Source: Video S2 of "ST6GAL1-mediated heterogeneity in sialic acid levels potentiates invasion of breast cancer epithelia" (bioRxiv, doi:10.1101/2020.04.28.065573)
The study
The authors sort the human triple-negative breast cancer line MDA-MB-231 by lectin staining into cells with medium or high surface α2,6-linked sialic acid, and test how the two populations behave in extracellular matrix.

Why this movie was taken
It shows the medium population in a 3D assay; a companion movie shows the high population. Cells were grown as a multicellular cluster coated with laminin-rich basement membrane matrix, then embedded in fibrillar Type 1 collagen (rat tail). Brightfield only, single panel, no fluorescent marker; both matrices are unlabelled. One image every 10 min for 24 h (145 frames), 200X total magnification, no printed clock or scale bar. A square patch of slightly different grey in the top left corner is not explained. The identification as the medium population follows the caption number and the supplement list; nothing in the frames confirms it.

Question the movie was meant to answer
Over a day in collagen, does the cluster change in size, do single cells separate from it, and if so how many, how fast and where do they go?

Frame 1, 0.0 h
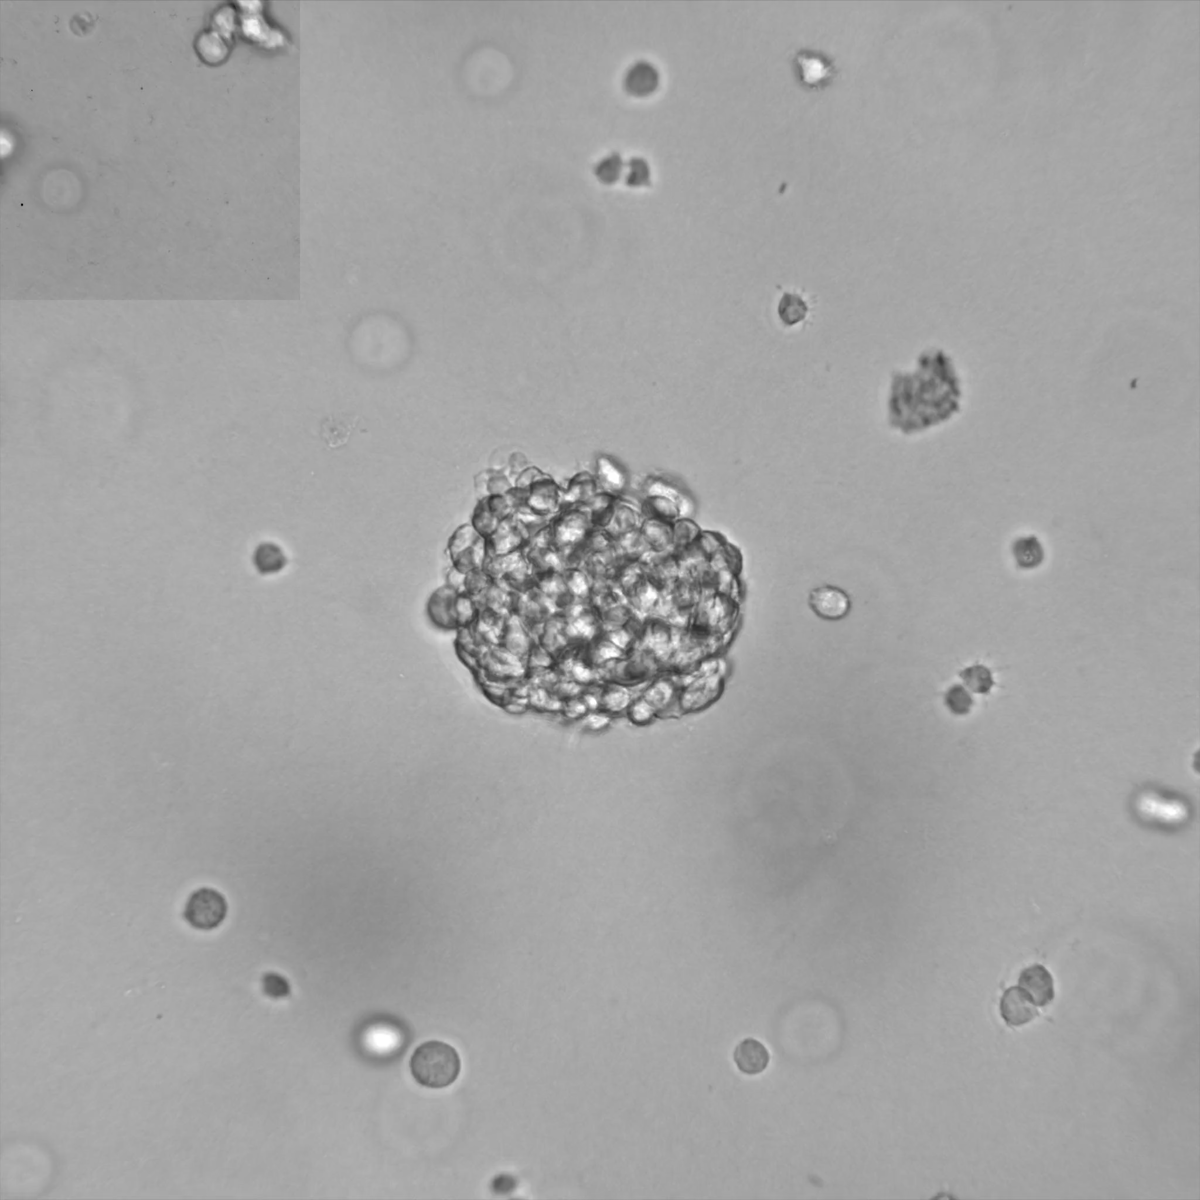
The cluster models a small tumour meeting the tissue around it: MDA-MB-231 cells sit inside a laminin-rich coat standing in for basement membrane, with fibrillar collagen I outside as stroma. From other work, these mesenchymal-like cells make little E-cadherin, so weak cell-cell contacts and shared matrix probably hold them together. To leave, a cell must cross the coat by proteolysis or by squeezing through, then grip collagen through integrins and pull itself along. The α2,6-linked sialic acids, which ST6Gal1 adds to N-glycans, including those on β1 integrins in other cells, could tune that adhesion; the experiment tests how cells with a medium level behave.

At the start the cluster is compact and has not visibly invaded. Its cells are mostly rounded and packed several layers deep, so their outlines overlap, and the margin is bumpy with no strands or long protrusions reaching into the collagen. A few round cells bulge from the edge or sit loosely on it; they may be poorly attached or dying rather than departing. Single cells and pairs already lie in the surrounding gel, some bearing short spikes, probably early contacts with fibres. They were there before filming, so only cells tracked out of the cluster can count as leavers. Both matrices are unlabelled, so the coat's integrity cannot be judged.

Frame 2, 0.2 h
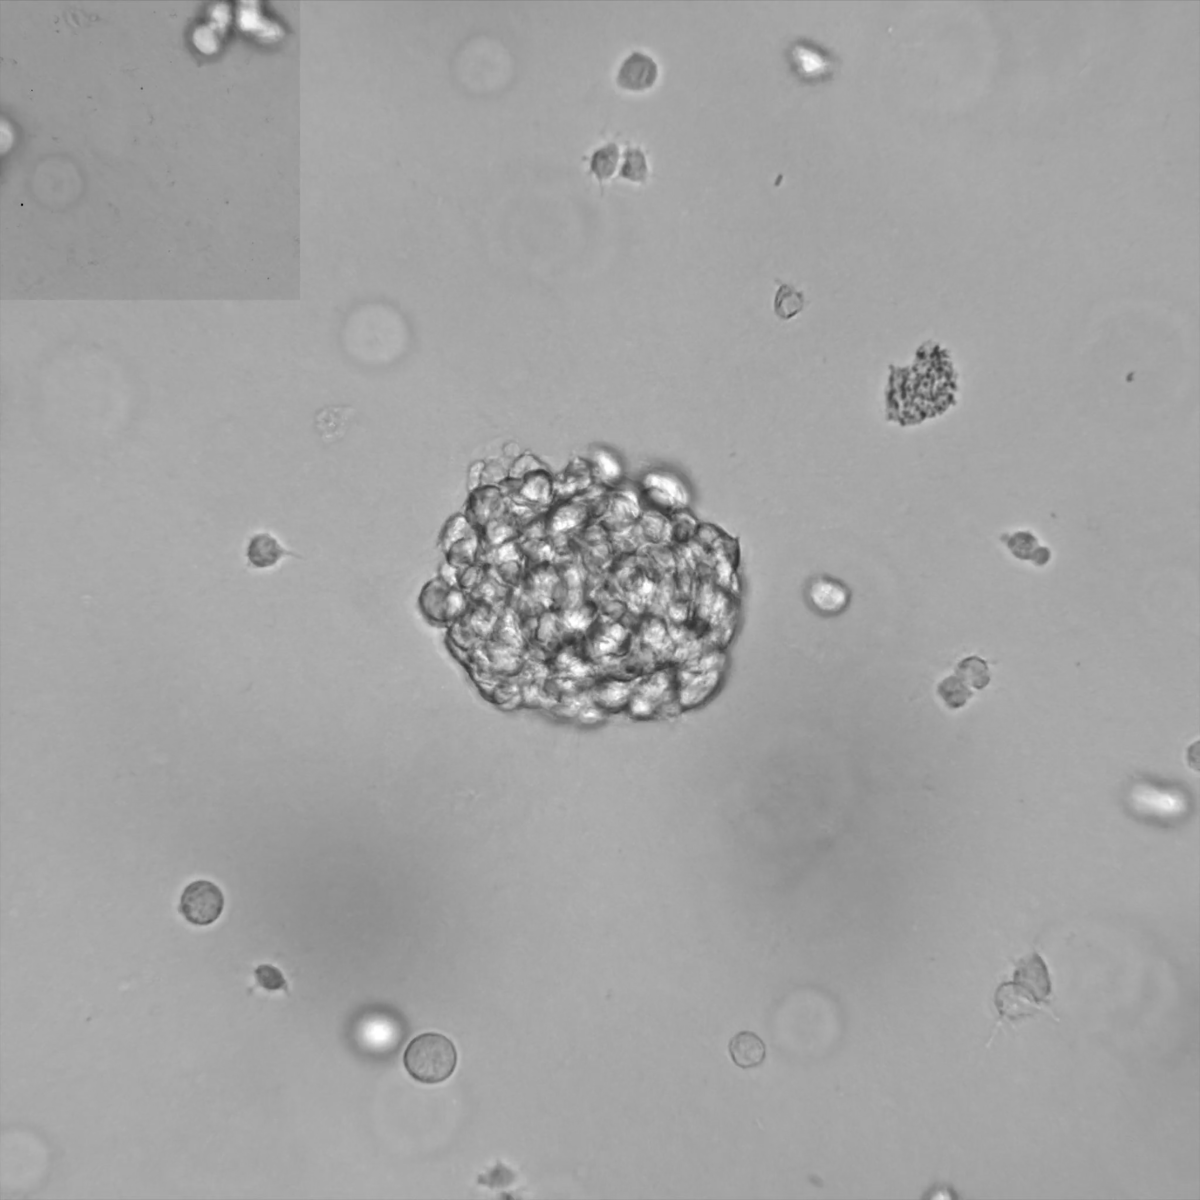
The single cells already in the gel are probably testing the collagen, while the cluster stays intact. Within ten minutes the lone cell left of the cluster shows a thin process pointing toward it, and the pair at lower right has longer, fine spikes trailing from its edges. Actin-rich protrusions can form in minutes, and in other work such extensions grip fibres through integrins before the cell body moves. The isolated cell on the far right now has a spike on one side and a rounded lobe on the other, which could be a bleb or a small neighbour. The focal plane also shifted, so some of these structures may only have become visible.

The cluster keeps its size, and no cell has left it. One small point now stands out on its upper right margin, perhaps a first protrusion, but it needs to persist. The whole field moved together slightly, which is drift, not migration.

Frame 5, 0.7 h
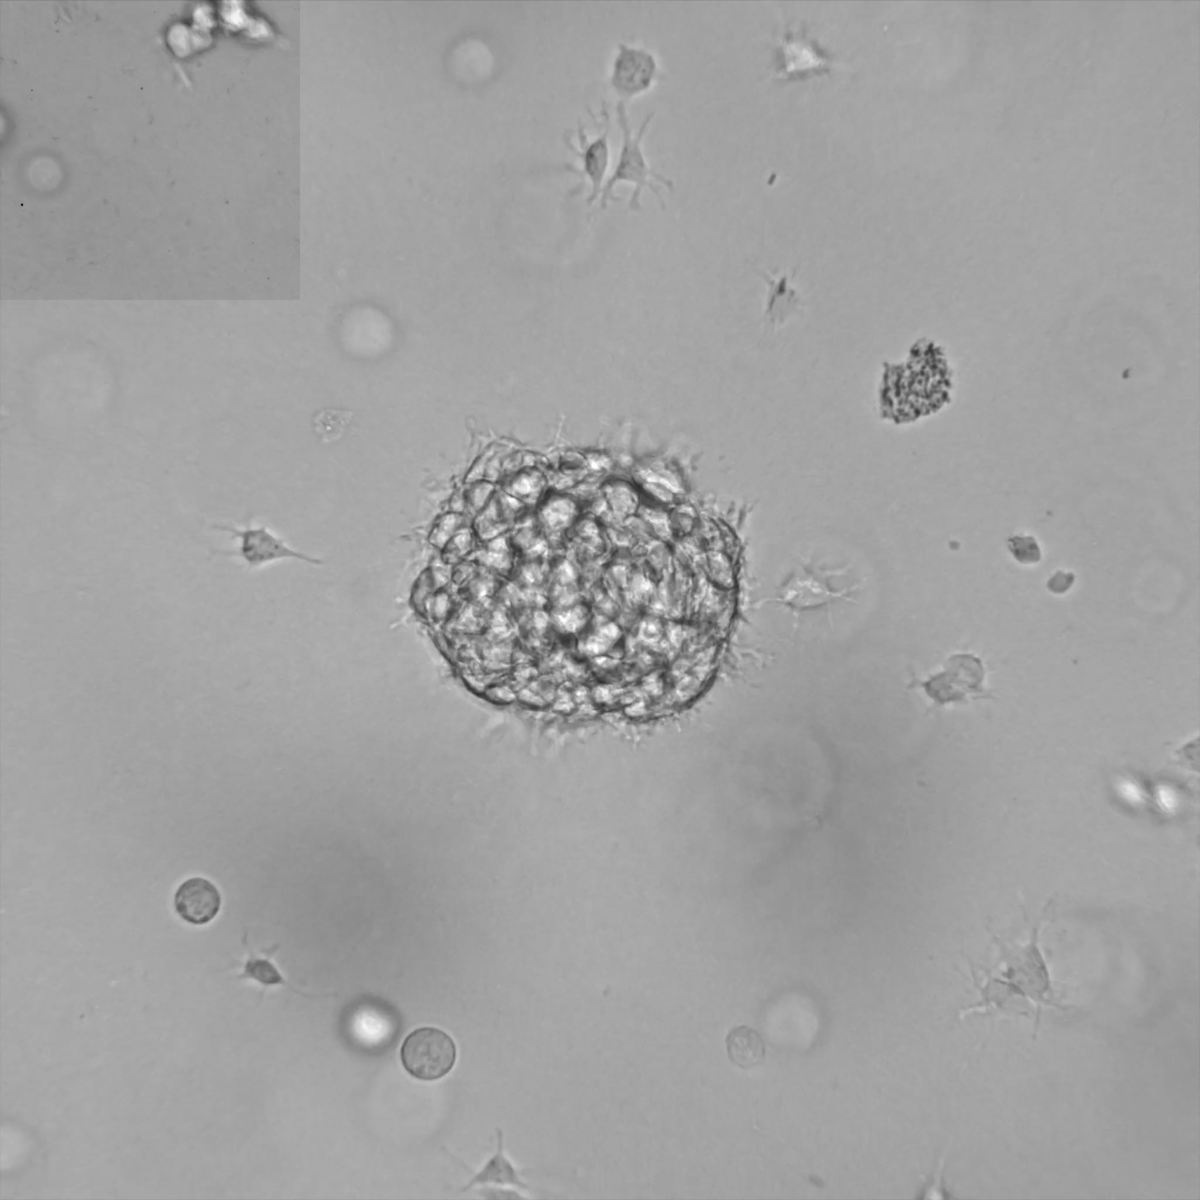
The surface cells of the cluster have begun probing the matrix. Fine, probably actin-rich protrusions appear first at a few places on the left and upper right margin, then around most of the edge by 0.7 h. The small point seen earlier was therefore probably an early one. They may be passing through a thin or patchy laminin coat to reach collagen, but with both matrices unlabelled they could still be inside it.

Bulging edge cells flatten into a smoother outline, including the round one on the left, so most were attached and alive rather than dying. The cluster barely changes in size and no cell has left.

Isolated cells extend branched processes over the same half hour, so the trigger is probably shared, such as recovery after embedding or warming. The cell to the right of the cluster goes from round to spiky, but was always separate. Several cells stay round, apparently not engaging. The far-right lobe has separated from its cell, making a simple bleb unlikely.

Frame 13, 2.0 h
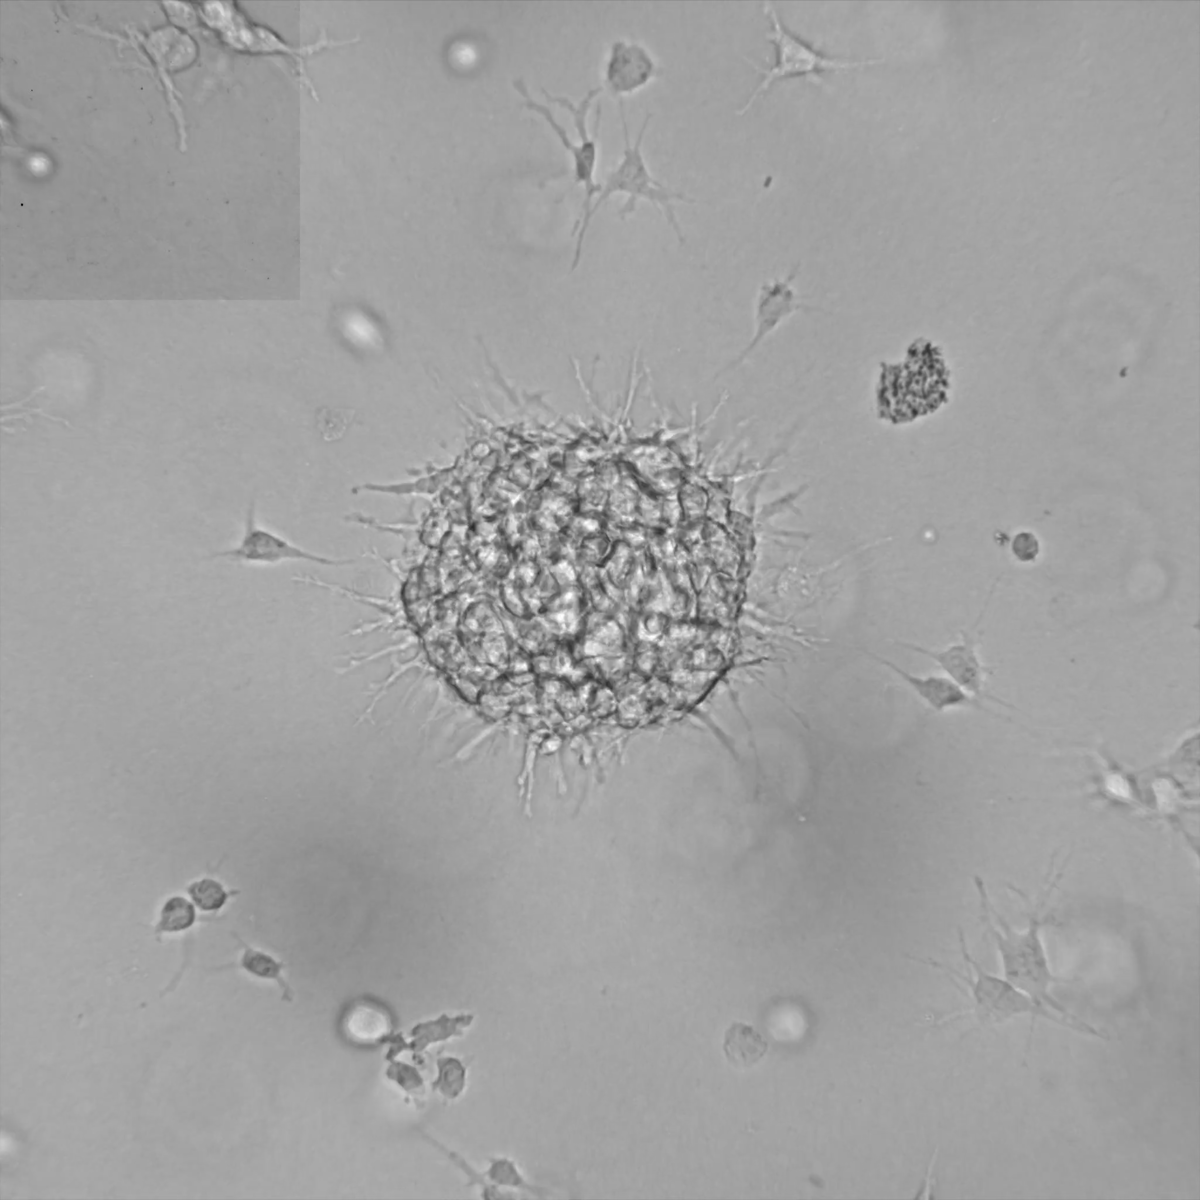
The cluster's surface cells are moving from probing to reaching well into the surrounding gel. Short spikes lengthen steadily around nearly the whole margin, the longest now about two cell diameters, some thick-based or branched. Actin polymerisation probably drives them, with integrin grip on collagen stabilising those that persist. The longest have probably crossed the coat. Cell bodies stay behind, so no cell has left. The cluster widens by roughly a tenth, too fast for growth by division; surface cells spreading or pulling outward could explain it, though focus may contribute.

Isolated cells extend similar processes, and the spiky pair to the right of the cluster elongates and partly separates, so reaching is not special to the cluster.

Two of the smooth round cells below the cluster were probably in mitosis rather than failing to engage, as I suggested earlier. One becomes two cells by 1.2 h, and both daughters put out processes. The other breaks up at 1.3 h into two lumpy cells plus a ragged piece, probably a blebbing or abnormal division, though fragmentation remains possible.

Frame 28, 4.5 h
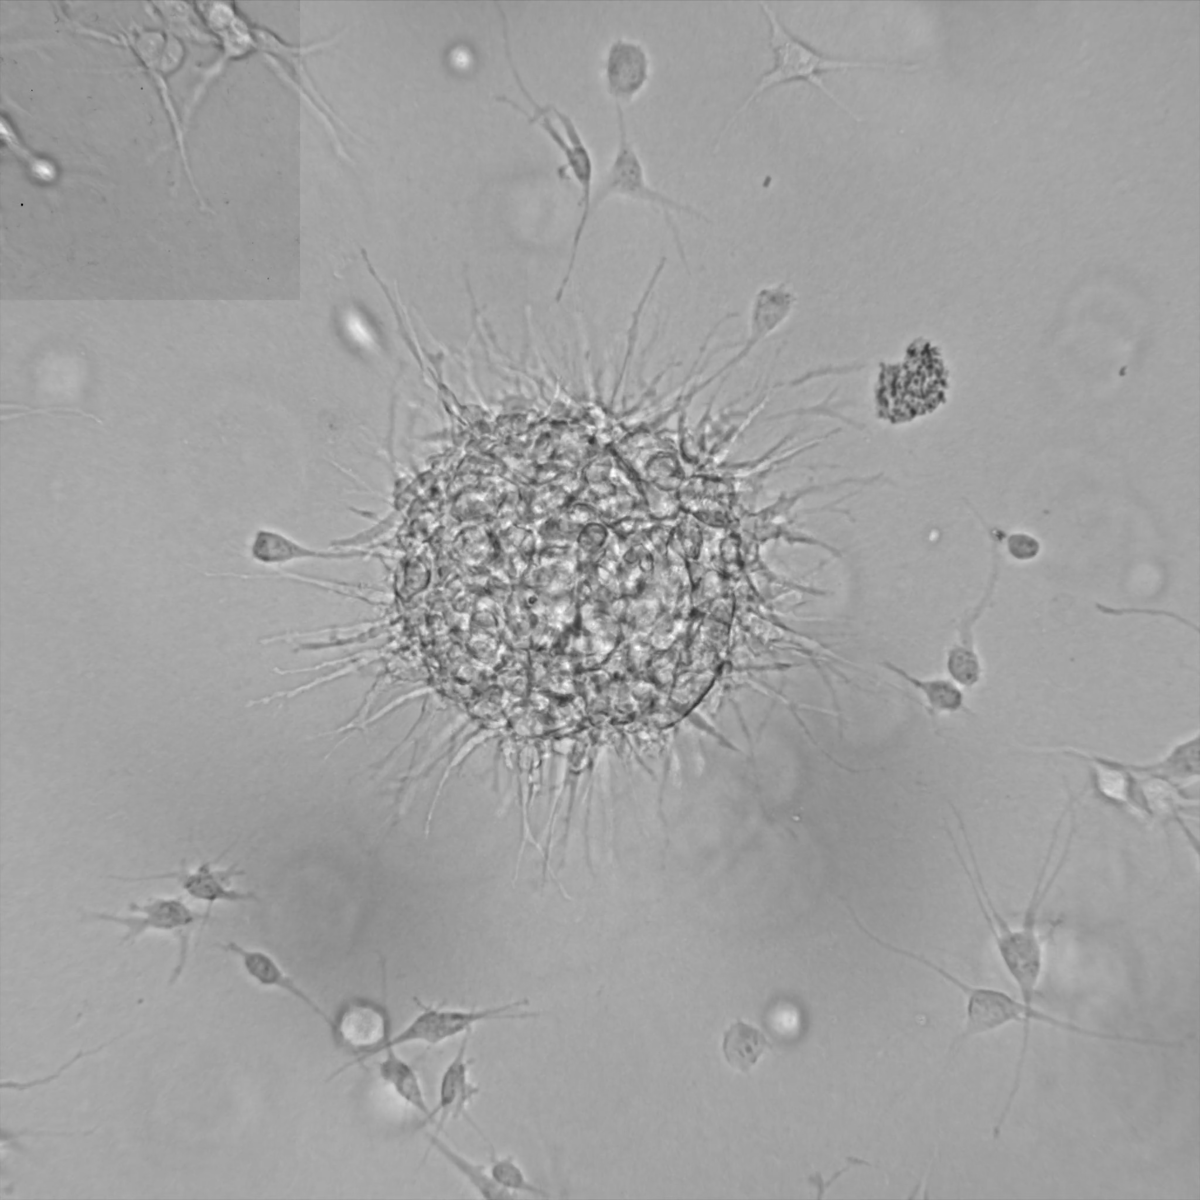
The surface cells keep extending into collagen without yet moving their bodies out. Their protrusions lengthen steadily and mostly radially, the longest from about two cell diameters to roughly half the cluster's width, and become more numerous. Tapered bases on the upper left margin suggest a few cells are elongating outward, but none has left. The cluster widens only slightly, so reaching is outpacing expansion.

The lone cells to the left and upper right drop most other processes and keep one main process pointing at the cluster, while their bodies barely move. Cluster traction may be aligning collagen along these lines and guiding them, but fibres are unlabelled and two cells are weak evidence. The separate spiky cell beside the right margin is no longer distinct, through defocus or contact.

Below, I must correct fragmentation: the ragged piece spreads into a spindle cell, as do its two neighbours, so all three look alive. That fits three-way division, or two daughters beside an existing cell.

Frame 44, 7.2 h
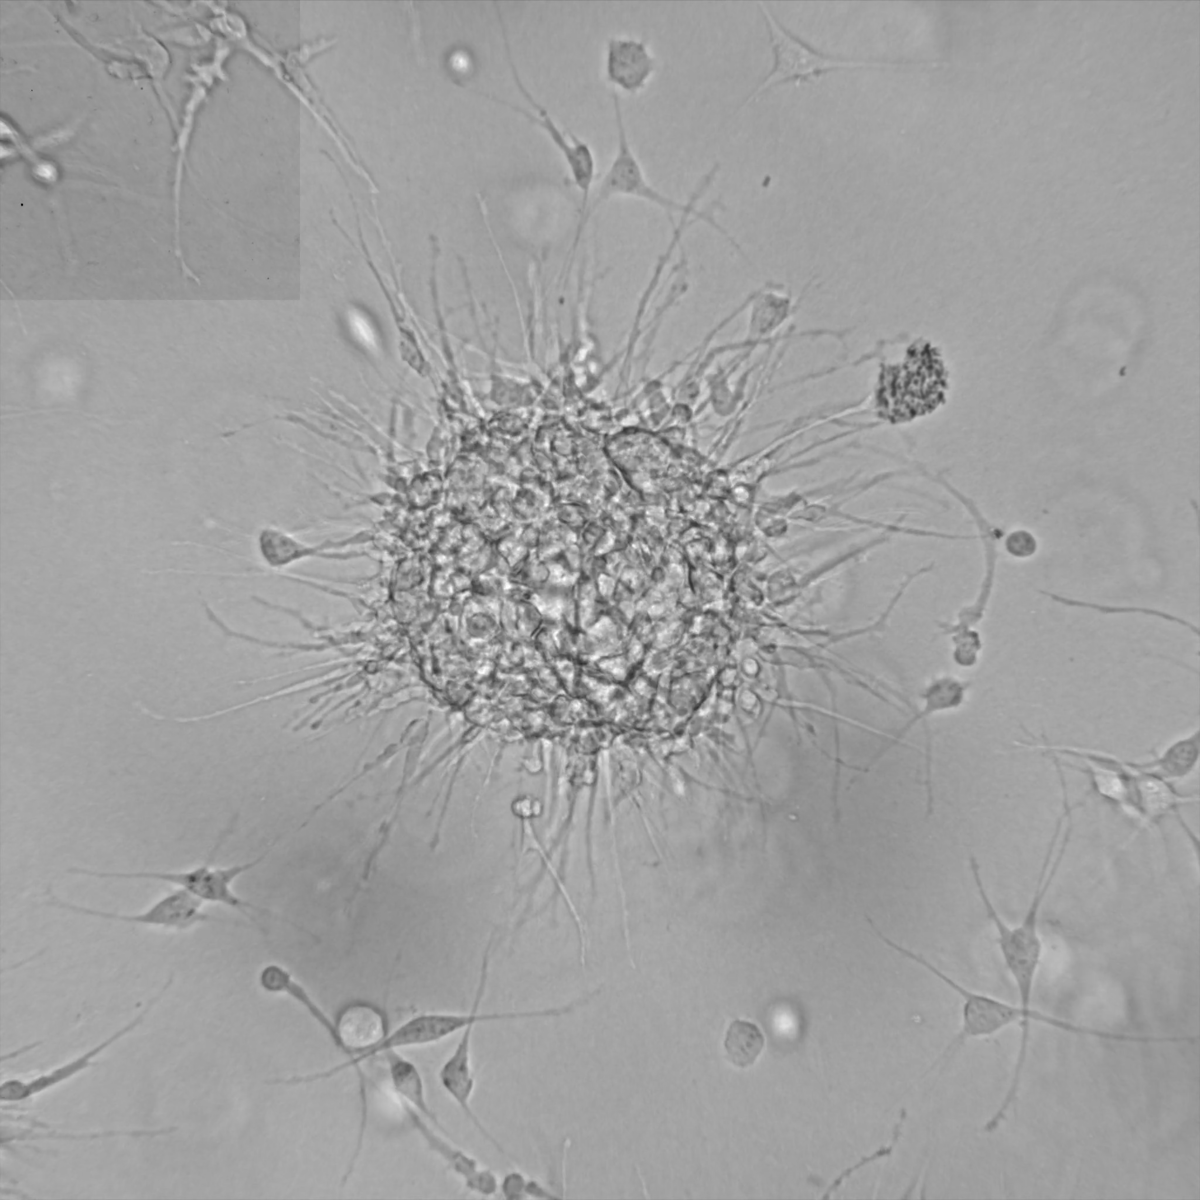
Invasion is passing from reaching to cell-body movement. Bodies follow the protrusions outward, first on the upper right margin from about 5.3 h, then on the upper left, where an elongated body advances roughly one cell length along its long process by 7.2 h. Adhesion at the front and actomyosin contraction probably pull the bulky nucleus through coat and collagen, the slow step that would explain hours of reaching first. Most emerging cells still seem linked to the cluster. Below it, a cell emerges from about 6.3 h and then stands clear of the margin, the best candidate for a first leaver. Its rounded, two-lobed body could mean division or blebbing, and thin strands may still connect it.

Protrusions lengthen further, some to about two-thirds of the cluster's width, and the margin grows ragged with slight widening.

The lone cells left and upper right barely move despite their processes toward the cluster, so pointing has not become migration. Near the right side, one lone cell instead drops its cluster-facing process and extends others, weakening my guidance idea.

